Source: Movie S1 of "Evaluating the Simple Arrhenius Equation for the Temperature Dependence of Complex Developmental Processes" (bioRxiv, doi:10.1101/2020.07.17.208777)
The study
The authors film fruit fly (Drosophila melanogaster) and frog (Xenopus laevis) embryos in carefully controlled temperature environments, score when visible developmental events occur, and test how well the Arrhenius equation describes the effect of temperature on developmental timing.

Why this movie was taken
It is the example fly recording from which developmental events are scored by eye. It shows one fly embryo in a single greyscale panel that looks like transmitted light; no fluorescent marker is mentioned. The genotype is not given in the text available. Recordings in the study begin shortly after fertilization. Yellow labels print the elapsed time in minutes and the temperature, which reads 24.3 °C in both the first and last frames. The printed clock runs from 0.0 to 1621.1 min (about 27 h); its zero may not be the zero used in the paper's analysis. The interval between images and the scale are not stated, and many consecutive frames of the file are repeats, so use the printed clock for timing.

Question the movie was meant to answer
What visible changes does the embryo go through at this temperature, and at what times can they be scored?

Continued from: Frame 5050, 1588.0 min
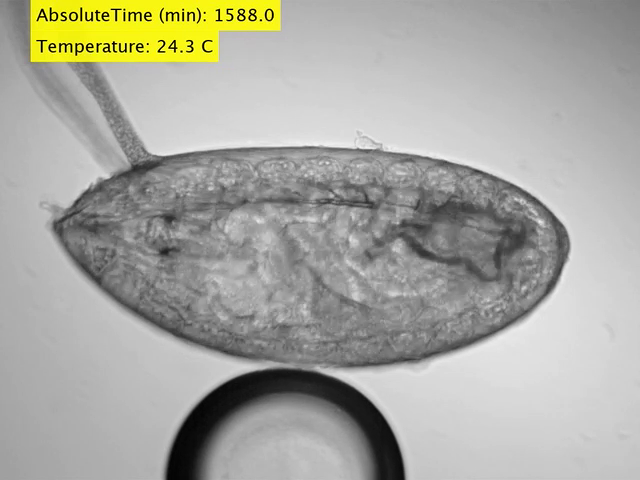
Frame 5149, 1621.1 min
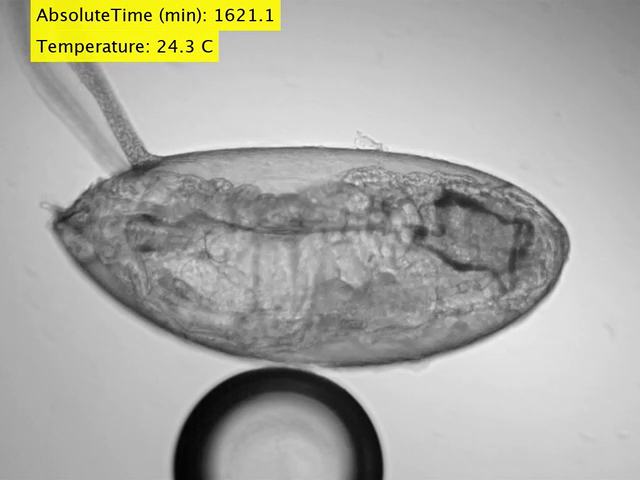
The larva goes from a quiet bout to a strong retract-and-push movement, but the recording ends with it still inside its shell. Through 1609 min its posture changes little, apart from a shallow dorsal fluid space and a brief ventral gap; denticle belts sharpen ventrally. At 1612 min the anterior body draws back from the tip and smears with motion, leaving fluid anteroventrally. By 1615 min the thrust has reversed: a dark mark, probably the mouth hooks, reaches the anterior tip, with paired marks behind it that fit the pharyngeal skeleton. Fluid collects posteroventrally as the body shifts forward, and the tracheal trunk tilts.

By 1621 min the marks have drawn back, the posterior pole has largely refilled, and the back has sunk into a deep hollow. Crosswise folds mid-body suggest longitudinal muscle contraction, although motion smear and rolling may contribute. In other fly larvae, such thrusts help tear the envelope; no tear is visible here, so hatching time cannot be scored.

The dark tubes now frame a clear space as the body bends, again favouring Malpighian tubules over gut contents.

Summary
A fly embryo builds a larva from stored yolk and maternal products, first dividing nuclei in shared cytoplasm, then enclosing them in cells that fold, migrate and form organs. Pole cells bud at 24 min, the last cleavage is scored at 82.4 min, and cells elongate until 129.4 min. The ventral layer then thickens abruptly, probably as mesoderm invaginates, and from 135.8 min pole cells ride dorsally on the extending germ band. The band nears the head by 223 min and its tip pauses, although tissue within it creeps backward from about 285 min. Scored retraction runs from 385.9 to 500.7 min, exposing probable amnioserosa. Midgut rudiments meet by 482 min and enclose yolk, which leaves the back by 673.1 min as dorsal closure is probably finishing. Constrictions divide the gut by 765.8 min, and it coils by 917 min. Body movement starts near 945 min and gas fills the tracheae at 1132.1 min. After a quieter spell, the larva bends, retracts and thrusts strongly from about 1423 min. It remains in its shell at 1621.1 min.

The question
The movie answers this well up to First Breath. Printed scores give 13th cleavage 61.4 min, last cleavage 82.4, cell elongation 95.4–129.4, pole-cell migration 135.8 (start), 144.4 (horizontal) and 156.1 (end), germ-band retraction 385.9–500.7, yolk retraction 673.1, yolk segregation 765.8 and First Breath 1132.1. The study sets its zero at the last syncytial cleavage, so these become, for example, 303.5 and 418.3 min for retraction and 1049.7 min for First Breath. The images agree with the labels, but they also show that some onsets are thresholds: band tissue moves backward about 100 min before retraction is scored. Dorsal closure and head involution are less certain because seams and cell edges are unresolved. Hatching is not reached. One embryo at 24.3 °C cannot show temperature dependence.

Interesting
First, the larva is still enclosed 489 min after First Breath, although in other fly embryos the tracheae fill just before hatching (PMC4736026). Its movements, from early twitching through a quieter spell to vigorous head retraction and thrusting, resemble the normal motor sequence (PMC10713690), and a probable hatched neighbour passes at 1378 and 1426 min. It may be delayed or unable to rupture its envelope, through weakness, genotype or mounting. The lateness is clear; the cause is not. Siblings filmed to hatching, with and without chorion, would test this.

Second, the band begins to slide back around the posterior bend by about 285 min while its tip holds, and a fluid gap opens at the posterior pole from about 300 min, reaches nearly 5% of egg length by 404 min and closes by 531 min. The timing is measured; that tension in the band opens the gap is a guess. Tracking labelled cells, and measuring the gap in retraction-defective embryos, could test it.

Third, dark looped tubes stand out posteriorly, darkening mainly between about 1396 and 1456 min and then staying dark; they are probably Malpighian tubules holding urate. Prolonged confinement might increase the deposit. Their identity is moderately sure, the link to confinement weak. A tubule reporter, polarized light and *rosy* mutants, which cannot make urate, would test identity; comparing hatched siblings of equal age would test confinement.

